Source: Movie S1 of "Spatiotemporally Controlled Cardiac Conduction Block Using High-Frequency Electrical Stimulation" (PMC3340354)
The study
The authors grow confluent, beating layers of HL-1 mouse atrial cardiomyocytes on microelectrode arrays, apply alternating current (AC) through electrodes of different shapes, and test how frequency and amplitude affect electrical activity, using calcium imaging and extracellular recording.

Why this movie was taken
It shows one culture before, during and after AC stimulation through a large electrode enclosing a rectangular area. The stimulus is on from t = 5.7 s to t = 16.6 s (probably a 50 µA peak-to-peak, 5 kHz square wave, as in the matching figure). The electrode is not outlined in the frames seen. Whether this culture was paced or beat spontaneously is not stated. Cells carry the calcium dye Fluo-4, shown in false colour: red is high calcium, blue low. Drift was removed, each pixel was scaled to its range during normal beating, and frames were median filtered. Single panel, 10x objective, 20 frames per second, about 25 s, clock printed. Scale bar 500 µm.

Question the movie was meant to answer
Does calcium activity change during the AC stimulus, where in the field, and what happens after it ends?

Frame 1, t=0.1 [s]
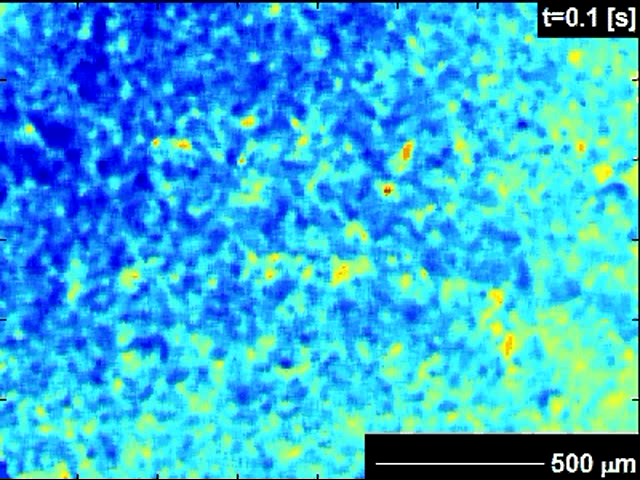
This is a confluent sheet of HL-1 atrial myocytes, electrically joined through gap junctions so that it behaves as one excitable tissue. Normally, an action potential starting in a pacemaking region, or at a pacing site, passes from cell to cell. In each cell it opens L-type channels, and the calcium that enters triggers a larger release from the sarcoplasmic reticulum through ryanodine receptors. SERCA and the sodium-calcium exchanger then clear it. Fluo-4 reports this transient, which lags and outlasts the voltage change it follows. The experiment asks whether kilohertz AC, alternating too fast for the membrane to fire on each cycle, changes this activity, and whether any effect stays near the electrode and reverses.

The stimulus is still more than five seconds away, so this is baseline. The sheet is between peaks: most cells sit low to intermediate in their own beating range, lowest toward one corner and higher along the opposite margin. That smooth gradient suggests neighbouring regions are at different phases of a travelling beat, probably late recovery, though a single frame cannot exclude an early rise. Scattered cell-sized spots of higher signal may be myocytes recovering slowly or out of step, but per-pixel scaling also exaggerates noise in weakly responding cells.

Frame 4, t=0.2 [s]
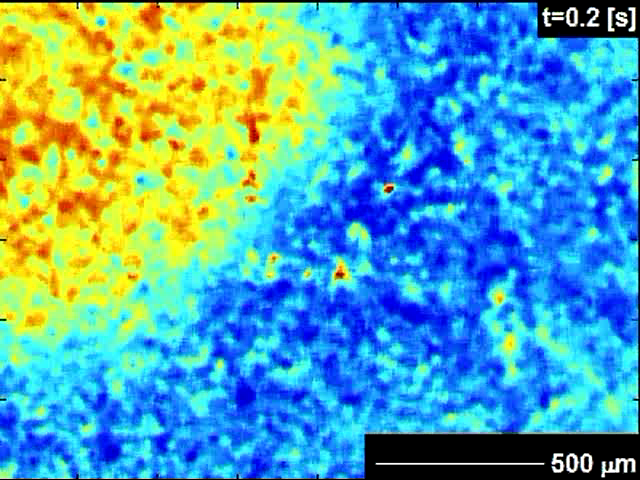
A new beat is sweeping through the sheet. Myocytes in the corner that was lowest before rise first, and the rise then advances diagonally as a continuous, slightly convex front, so the wave probably began beyond the field. Its front covers roughly 350 µm per 50 ms frame, about 7 mm/s. That is far too fast for calcium diffusion and fits action potentials passing through gap junctions, each triggering sarcoplasmic reticulum release. It is within the 4-41 mm/s reported for HL-1 lines, which conduct about ten times more slowly than mouse atrial myocytes [PMC3938655]. Each region goes from near its minimum to high within about one or two frames, as expected of synchronised release.

Ahead of the front, cells along the opposite margin keep falling as calcium is cleared from the previous beat. This supports the late-recovery reading and suggests that beat travelled the same way: the corner now firing had recovered longest. Isolated bright spots ahead of the wave do not spread, so they are not starting beats. This is unstimulated conduction, the reference for the AC period.

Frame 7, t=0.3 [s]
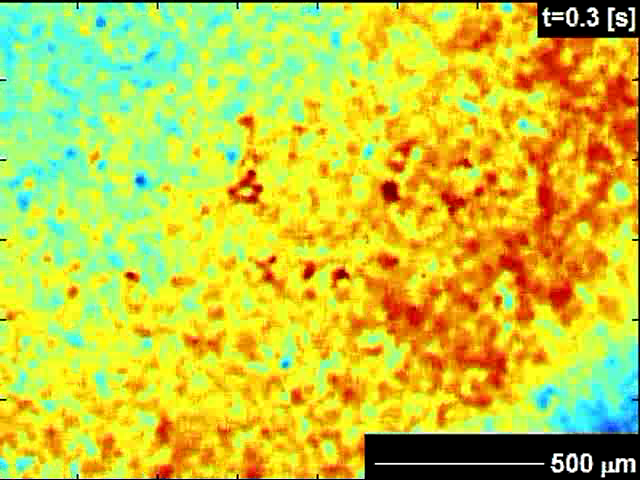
The beat has now recruited almost the whole sheet, and the myocytes that fired first are already recovering. The front keeps its direction and travels about 1 mm in 150 ms, roughly 7 mm/s and close to the earlier estimate. Only the far corner still lags, partway up its rise. No region blocks or bends the wave, so coupling and excitability look fairly uniform across the field before stimulation.

Behind the crest, calcium falls gradually. The first-activated corner has dropped from high to about mid-range over these 150 ms, while cells at the front climb from near minimum to high in one to two frames. This asymmetry fits a brief, synchronised sarcoplasmic reticulum release followed by slower removal, mostly by SERCA and the exchanger. The recovery gradient follows the activation order.

The spots that were high ahead of the wave stay high or enlarge as it passes without deflecting it. They are probably myocytes with raised resting calcium that still join the beat.

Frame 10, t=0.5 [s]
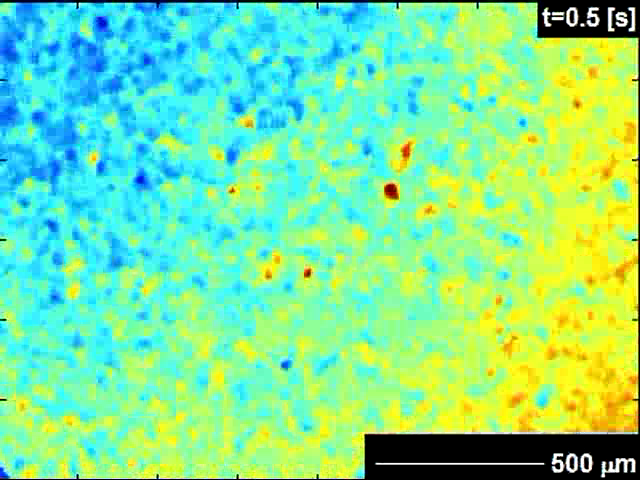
The wave has finished crossing the field and the whole sheet is now relaxing. Myocytes in the last corner went from near minimum to high within about 50 ms, so conduction reached the far margin without failing. Over the next 100 ms calcium fell everywhere and no new front appeared. The first-activated corner is now low again, roughly 300 ms after firing, while the last-activated margin is still above mid-range, so cells are probably clearing calcium at similar rates from staggered start times.

This gradient closely resembles the opening frame, which strengthens its reading as late recovery from an earlier beat along the same path. If rhythm holds, the first corner should fire again soon.

Many of the bright spots fade, only later than their neighbours, so slow removal explains them better than the raised resting calcium I suggested. One cell-sized spot stays near maximum throughout; it may be a calcium-overloaded cell, or a weak responder exaggerated by scaling.

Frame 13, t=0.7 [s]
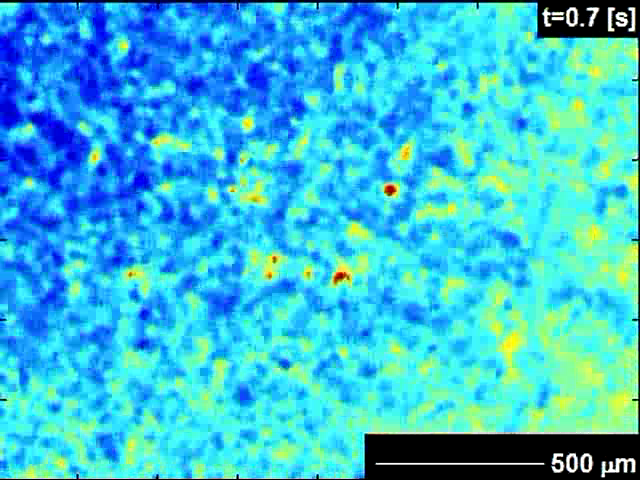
The sheet is still in diastolic recovery, with SERCA and the sodium-calcium exchanger probably lowering cytosolic calcium in every region. No cells have begun a new upstroke. The first-activated corner is nearing the bottom of its range, while the last-activated margin has dropped from well above mid-range to about the middle. The fall looks steeper at that margin than in the corner, as expected if removal slows when less calcium is left to pump, though per-pixel scaling makes rates hard to compare between regions.

The corner last fired nearly half a second ago, so this cycle is longer than "soon" in my last note implied. Its cells have probably regained excitability and are waiting for the next impulse from outside the field.

The cell-sized spot near maximum shrinks only slightly, and another bright spot flickers from frame to frame without spreading. For the flickering one, noise in a weak responder is likelier than a local calcium release.

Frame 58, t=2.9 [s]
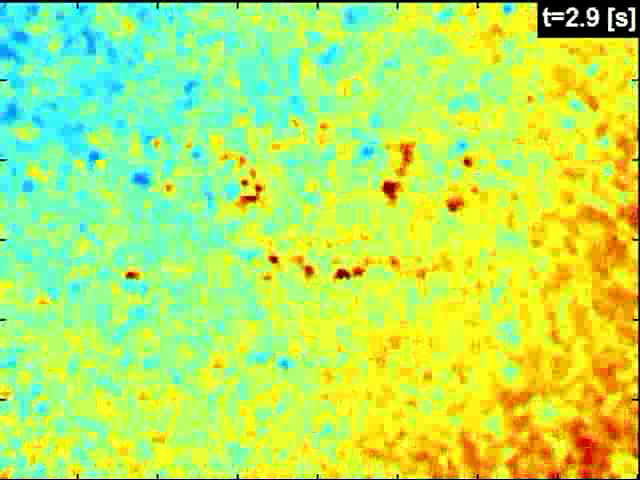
The sheet is just past the peak of another propagated beat, and SERCA and the exchanger are probably already lowering calcium. The first-activated corner has dropped below mid-range while the last-activated margin is still high. The impulse entered at the same corner about 350 ms ago and reached the far margin without block, again at about 7 mm/s.

Four waves have crossed since the last view, all entering at this corner and taking the same path at almost exactly 0.61 s intervals, or about 98 beats per minute. Such regularity points to one stable source outside the field, though its being a natural pacemaker or a pacing site remains open.

The same bright cells lag in recovery again, so slow relaxation seems to be a stable local property. I suggested calcium overload for one spot, but it fades almost completely just before this wave arrives, making delayed clearance more likely.

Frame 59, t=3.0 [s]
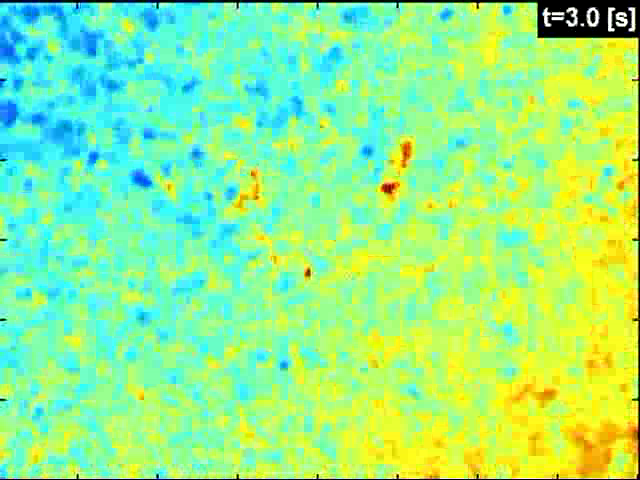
The sheet is clearing calcium after the beat and has not started a new one. The last-activated margin falls most, from high to a little above mid-range within about 50 ms. The first-activated corner, already low, drops only slightly. This repeats the pattern of the first beat and again fits removal that is faster when more calcium remains, with the same scaling caveat. Calcium falls in every region and the gradient keeps its direction, so relaxation follows the order of activation and no region is re-excited early.

In cardiac myocytes generally, SERCA refills the sarcoplasmic reticulum during this phase while ryanodine receptors and membrane channels regain their readiness, preparing the sheet for the next impulse.

Most of the bright, late-recovering spots shrink or vanish in this interval, and only a few stay near maximum. That argues against sustained overload for most of them. Vanishing within 50 ms is fast for slow clearance, however, so noise in weak responders probably contributes. Stimulation is still almost three seconds away.

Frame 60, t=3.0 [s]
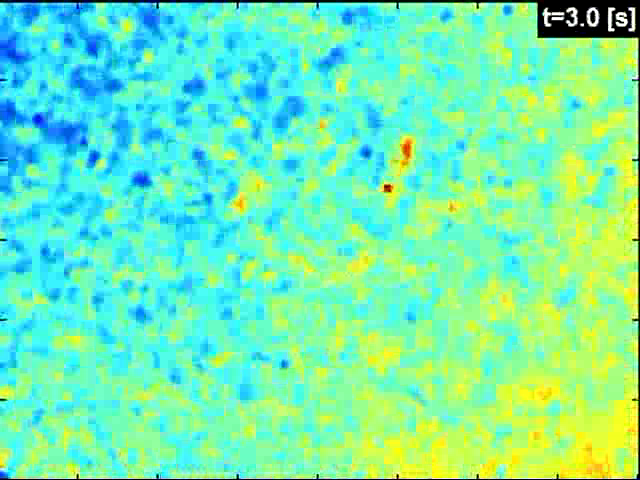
The whole sheet goes on relaxing, and no myocyte group starts a new upstroke. This is only about one frame (50 ms) after the last view, so the change is small. Calcium has dropped a little further in almost every region: the last-activated margin is now only slightly above mid-range, and more cells near the first-activated corner approach their minimum. The order of recovery is unchanged, which fits continued removal, probably by SERCA and the exchanger, with no local early beat.

The late spots do not all behave alike. A pair of bright patches near the middle shrinks but persists, as expected of slow clearance. A smaller spot nearby, however, falls from near maximum to just above mid-range in this single step, much faster than its neighbours decline. That is hard to explain by slow pumping, so for this one I now favour noise in a weakly responding area, enlarged by the per-pixel scaling.

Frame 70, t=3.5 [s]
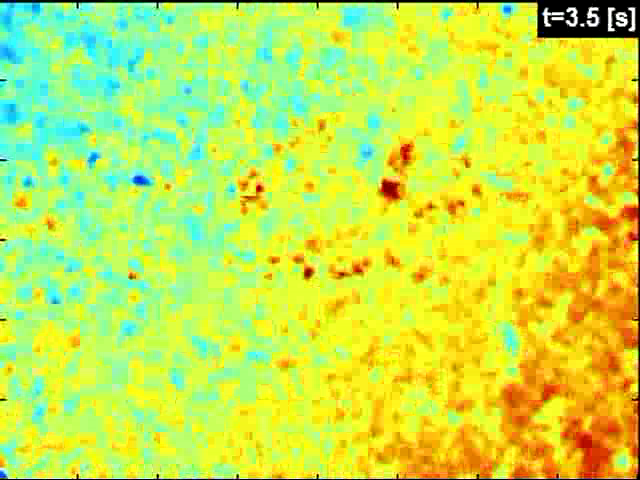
The sheet finishes recovering and then conducts another complete beat. Calcium falls everywhere until about 3.1 s, when myocytes in the usual corner fire. The rise crosses the field diagonally in roughly 300 ms, without block or a second focus. At 3.5 s the first-activated corner is already below mid-range while the far margin is near its peak, almost the same phase as 0.6 s earlier. That supports one regular source outside the field and gives a steady baseline, about two seconds before stimulation.

An elongated patch, probably one or a few myocytes, is lower than its neighbours before the wave and higher after it. It probably has a strong, clean transient that fills its scaled range. One cell-sized spot instead rises only slightly as the crest passes, from about a tenth to a third of its range. It sat near the top of that range at about 1.5-2.0 s, so its range is stretched and its small swing does not show a weak beat. Some bright spots near the middle rise and fall between beats while neighbours steadily decline, strengthening the noise reading for those.

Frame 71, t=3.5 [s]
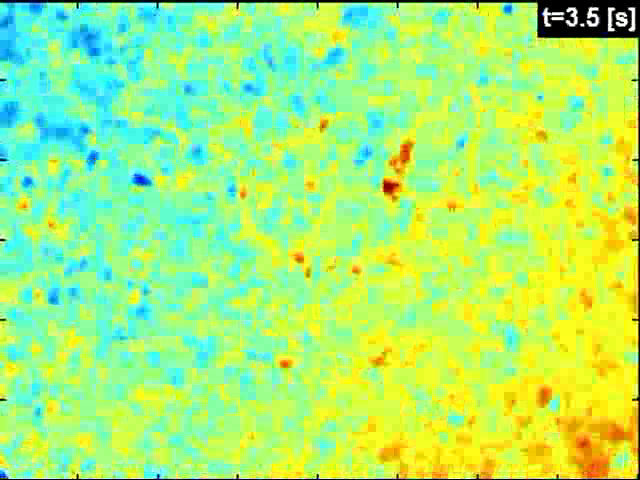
The sheet has moved past the peak of this beat into recovery, with no new upstroke anywhere. Both frames read 3.5 s, so they are less than about 100 ms apart. In that time the last-activated margin falls from near its peak to a little above mid-range, while the first-activated corner, already low, drops only slightly. Only the far corner, the last to fire, stays clearly high. Calcium removal, probably by SERCA and the exchanger, therefore follows the same order and time course as after earlier beats, which makes this a stable baseline about two seconds before stimulation.

The bright spots separate further. A scattered cluster and most of a row near the middle fade within this short step, but the neighbouring pair only shrinks, again fitting slow clearance there. The spot with the shallow rise during the crest is falling again with its neighbours, from a low level, as expected of a beating cell displayed on a stretched scale.

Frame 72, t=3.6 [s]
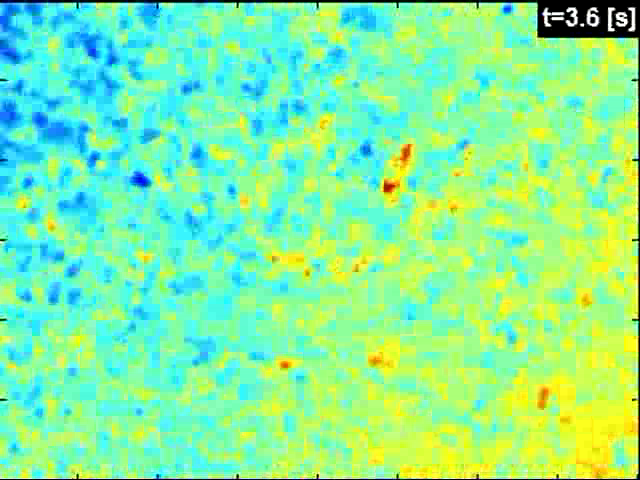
The sheet is still removing calcium after the beat, probably by SERCA and the exchanger, and no myocyte group has begun a new upstroke. The last-activated corner, the only clearly high region before, falls to somewhat above mid-range within about 50-100 ms. More myocytes near the first-activated corner approach their minimum, and the gradient between them keeps its direction. This nearly repeats the recovery seen around 3.0 s, so the baseline is still regular about two seconds before stimulation.

Local differences stand out more as the surroundings relax. One elongated, cell-sized patch near the last-activated corner stays high while the tissue around it drops, and the pair near the middle also persists; both fit slow clearance. A small patch nearer the far margin is instead lower than its neighbours, but it hardly falls as they do. It rose less with this beat too, so its displayed transient is shallow; early clearance would not explain that. Scaling could contribute to each.

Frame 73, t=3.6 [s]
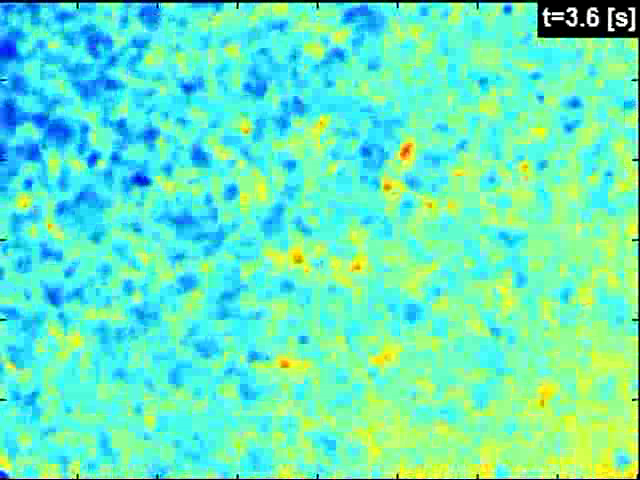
The sheet is in late recovery, with myocytes still removing calcium and no new front. This is about one frame (50 ms) later. The last-activated corner eases from somewhat above mid-range to just above it, and low patches become more numerous from the first-activated corner toward the middle. The gradient between them is now shallower. That fits removal slowing as each region approaches its diastolic level, so late-firing cells catch up with early ones, although per-pixel scaling also compresses regional differences.

The elongated patch near the last-activated corner has dropped clearly and the middle pair has shrunk to two small spots, consistent with delayed clearance rather than sustained high calcium. The small low patch nearer the far margin barely stands out now, because its neighbours have fallen to its level while it has scarcely changed; that again fits a shallow transient there. One cell-sized spot near the first-activated corner stays near the bottom of its range while its neighbours decline toward it. Baseline behaviour is unchanged.

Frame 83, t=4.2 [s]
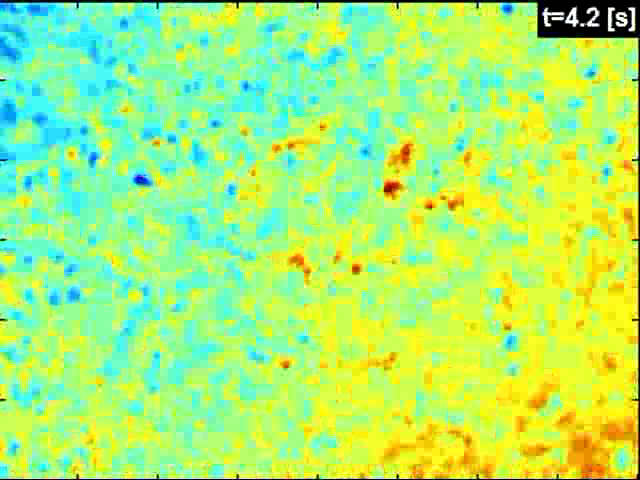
The sheet has conducted another full beat and is again removing calcium, probably through SERCA and the exchanger. Myocytes kept relaxing to near their minimum until about 3.75 s, when the usual corner fired, roughly 0.6 s after its last activation. The convex front crossed the field in about 300 ms without block or a second focus. By 4.2 s that corner is back below mid-range, and only the last-activated corner remains clearly high. Rate, path and speed are unchanged, about 1.5 s before stimulation.

The cell-sized spot near the first-activated corner again rises only slightly as the crest passes, from about a tenth to a quarter of its range, in step with its neighbours. It therefore joins the beat, and its low level probably reflects scaling or dye signal more than a failure to fire. One bright core in the middle pair strengthens late in diastole while its neighbours fall; slow clearance, which I favoured there, cannot explain this alone, so scaling noise probably contributes.

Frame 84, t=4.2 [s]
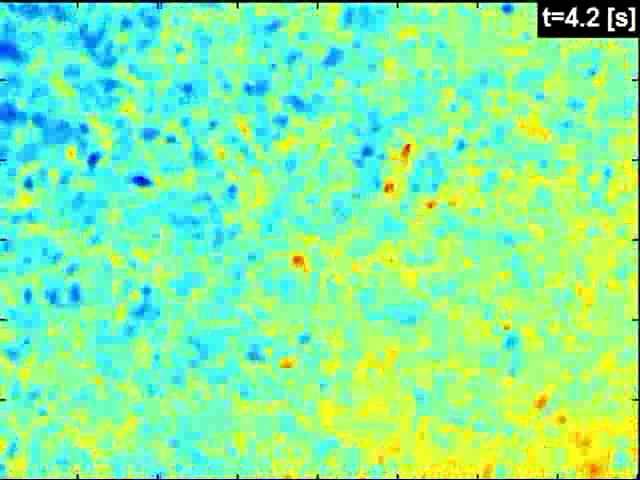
The sheet is still relaxing, with calcium removal, probably by SERCA and the exchanger, continuing everywhere and no myocytes starting a new upstroke. Both frames read 4.2 s, so this is one step of about 50 ms. The last-activated corner falls from clearly high to somewhat above mid-range, and low patches spread from the first-activated corner toward the middle. The recovery gradient keeps its direction, as after earlier beats, so the baseline is unchanged about 1.5 s before stimulation.

The late spots again diverge. The middle pair shrinks to two small cores and one spot nearby persists, as slow clearance would predict, although noise probably contributes. A neighbouring spot near its maximum instead drops to mid-range in this single step, too fast for slow pumping, so noise in a weak responder is likelier. The spot near the first-activated corner has returned to the bottom of its range after its shallow rise with the crest.

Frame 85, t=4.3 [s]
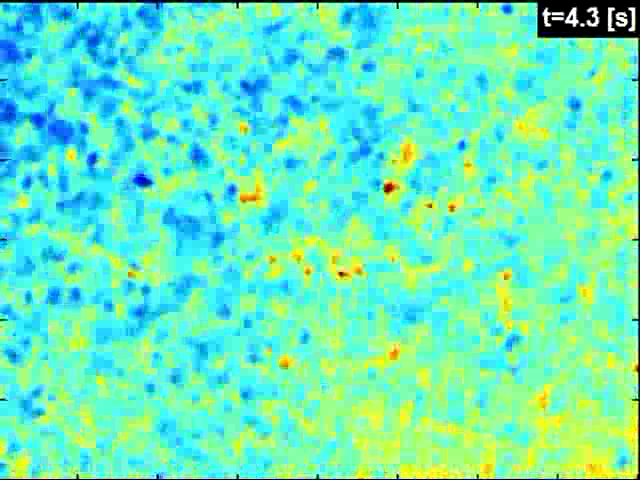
The sheet is in late recovery, with myocytes still lowering calcium, probably through SERCA and the exchanger, and no new front. Over roughly 50-100 ms the last-activated corner eases from somewhat above mid-range to only just above it. The middle of the field drops slightly below mid-range, and low patches grow near the first-activated corner. The recovery gradient is shallower but keeps its direction, matching the same phase one beat earlier, so the baseline is still regular about 1.4 s before stimulation.

Several small spots rise against this decline. One core of the middle pair strengthens to near maximum while the other fades, and spots along the nearby row appear where signal was mid-range. None spreads to coupled neighbours, so they are not starting beats. Slow clearance cannot make calcium rise, so scaled noise, perhaps with compression, adds to these spots more plausibly than local calcium release. The pair as a whole has risen and relaxed with every beat so far, so the noise sits on a real transient that stays high for longer.

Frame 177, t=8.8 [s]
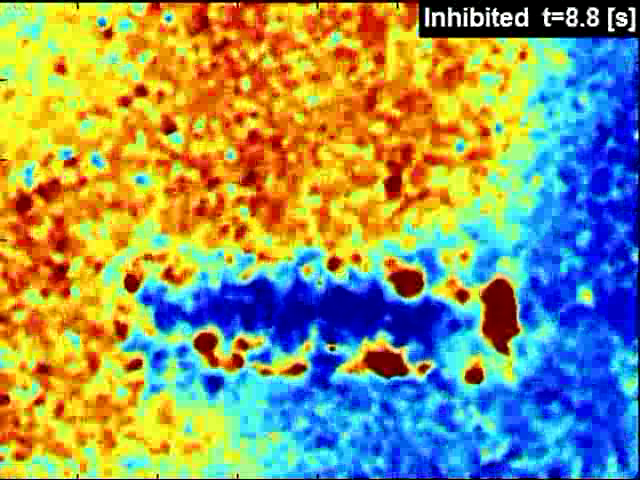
The AC stimulus has first excited, then silenced, a long rectangle of myocytes about 1.2 mm by 0.4 mm. At about 5.6 s the whole rectangle fired within one 50 ms frame, early in its cycle, and excitation spread outward over the field within 100 ms, meeting the sheet's own wave, which entered its corner on time. The next wave, at about 6.3 s, failed to raise the interior. Those cells relaxed over some 2 s to below their beating minimum and show no transient. Outside, the corner keeps its 0.61 s rhythm. Waves pass along one long side and around the near end, reaching the far side 20-30 ms later than at baseline, as expected of a detour.

A burst at onset is known from kilohertz nerve block [PMC6599251]. Held depolarisation probably then inactivates sodium and calcium channels, stopping L-type entry and reticulum release. Alternatively, only the border is blocked, isolating excitable cells inside. The onset does not decide: excitation from the border would fill so narrow a strip within one frame.

Border patches never relaxed after the onset beat and have climbed to saturation, perhaps from calcium entry or membrane leak in the strongest field, though scaling may exaggerate them. The earlier row of late spots lies along this border, so an electrode-edge effect probably shaped it.

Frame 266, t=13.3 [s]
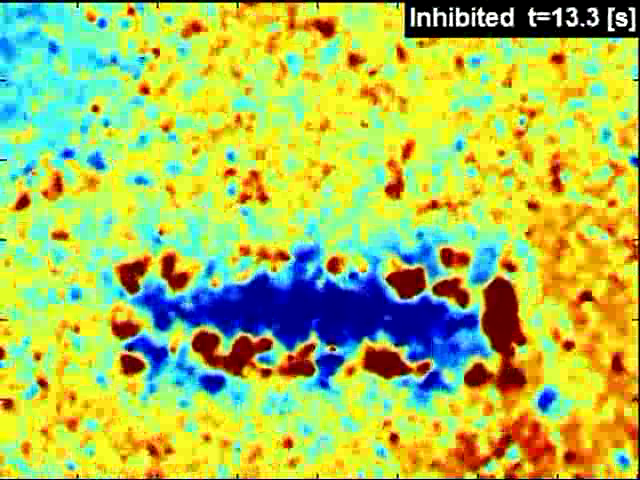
The myocytes in the rectangle are still silenced after nearly eight seconds of AC, and the cells along its border are gaining calcium. Through a full cycle the interior stays at or below its beating minimum with no transient, as expected if clearance continues without new release. Outside, beats still start from the usual corner about every 0.6 s and pass around the rectangle, with the corner beyond it still firing last, so the block has not spread appreciably.

The saturated border patches are more numerous, and some have enlarged or merged. They hold steady while neighbouring cells rise and fall, so they report a sustained, slowly building signal rather than flickering noise, though scaling may exaggerate its size. Depolarisation or membrane leak in the strongest field could let calcium enter faster than it is cleared. The calm interior then suggests a weaker effect there, or excitable cells cut off by a blocked border; this movie cannot yet separate these.

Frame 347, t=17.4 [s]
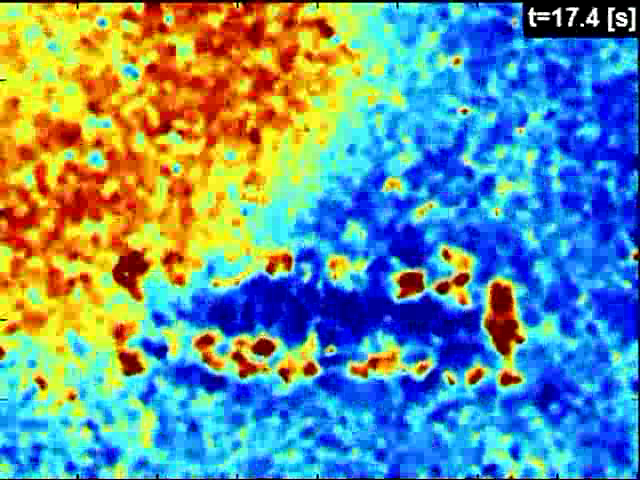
The silenced myocytes are conducting again, and they resumed before the printed end of the stimulus at 16.6 s. The wave at about 15.4 s was still excluded. Border calcium began to fall at about 15.8 s, and the wave that left the usual corner near 16.1 s crossed the rectangle by 16.3 s. The current may have stopped, or lost its effect, earlier than the label shows. A second wave crossed at about 16.8 s and a third is now reaching the near end. Gap-junction coupling and calcium release therefore survived ten seconds of block. Such prompt recovery fits channels regaining availability, or a reopened border; it cannot separate these. The source kept its 0.61 s rhythm throughout.

The interior is not yet normal. These first waves reach its cells some 15-25 ms later than at baseline, and in mid-rectangle the first transient was about 60% of its earlier swing and the second about 75%. Each peaks below mid-range and returns toward the bottom of the scale. The baseline is probably still lowered after beatless clearance, and release may be smaller, but the clipped minimum hides true amplitude. Border patches have shrunk yet stay high between beats, enlarging with the wave, as expected of excess calcium being gradually removed from living cells.

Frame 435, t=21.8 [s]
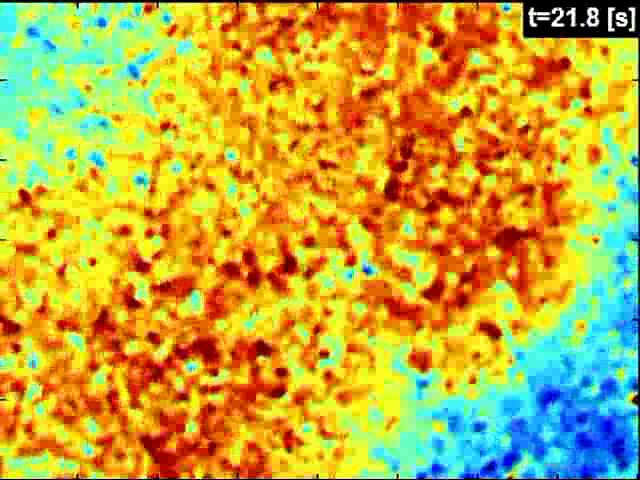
The formerly silenced myocytes now beat like the rest of the sheet, about 5.5 s after conduction returned. Over the latest cycle, still roughly 0.6 s long, the rectangle's cells fall and rise with their neighbours and again reach the high part of their range, with no obvious detour of the wave from the usual corner. Recovery came in steps. By about the fourth conducted beat, near 18 s, the delay had gone and the transient's swing was almost back to its earlier size. The diastolic level climbed more slowly, beat by beat, and regained its old value only at about 20-21 s. Calcium entering with each action potential probably restored it: in rat ventricular myocytes, diastolic calcium rises with stimulation rate and follows the balance of entry and efflux [PMC5556151].

The border cells have cleared most of their excess calcium: the large patch at the far end has shrunk to a small spot. SERCA and the exchanger probably did this once entry stopped, so any membrane leak was likely brief or has resealed. Remaining spots between beats, mainly along the near half of the long sides, resemble those before stimulation, so they need not be lasting injury. Recovery shows the block is reversible, not how it works.

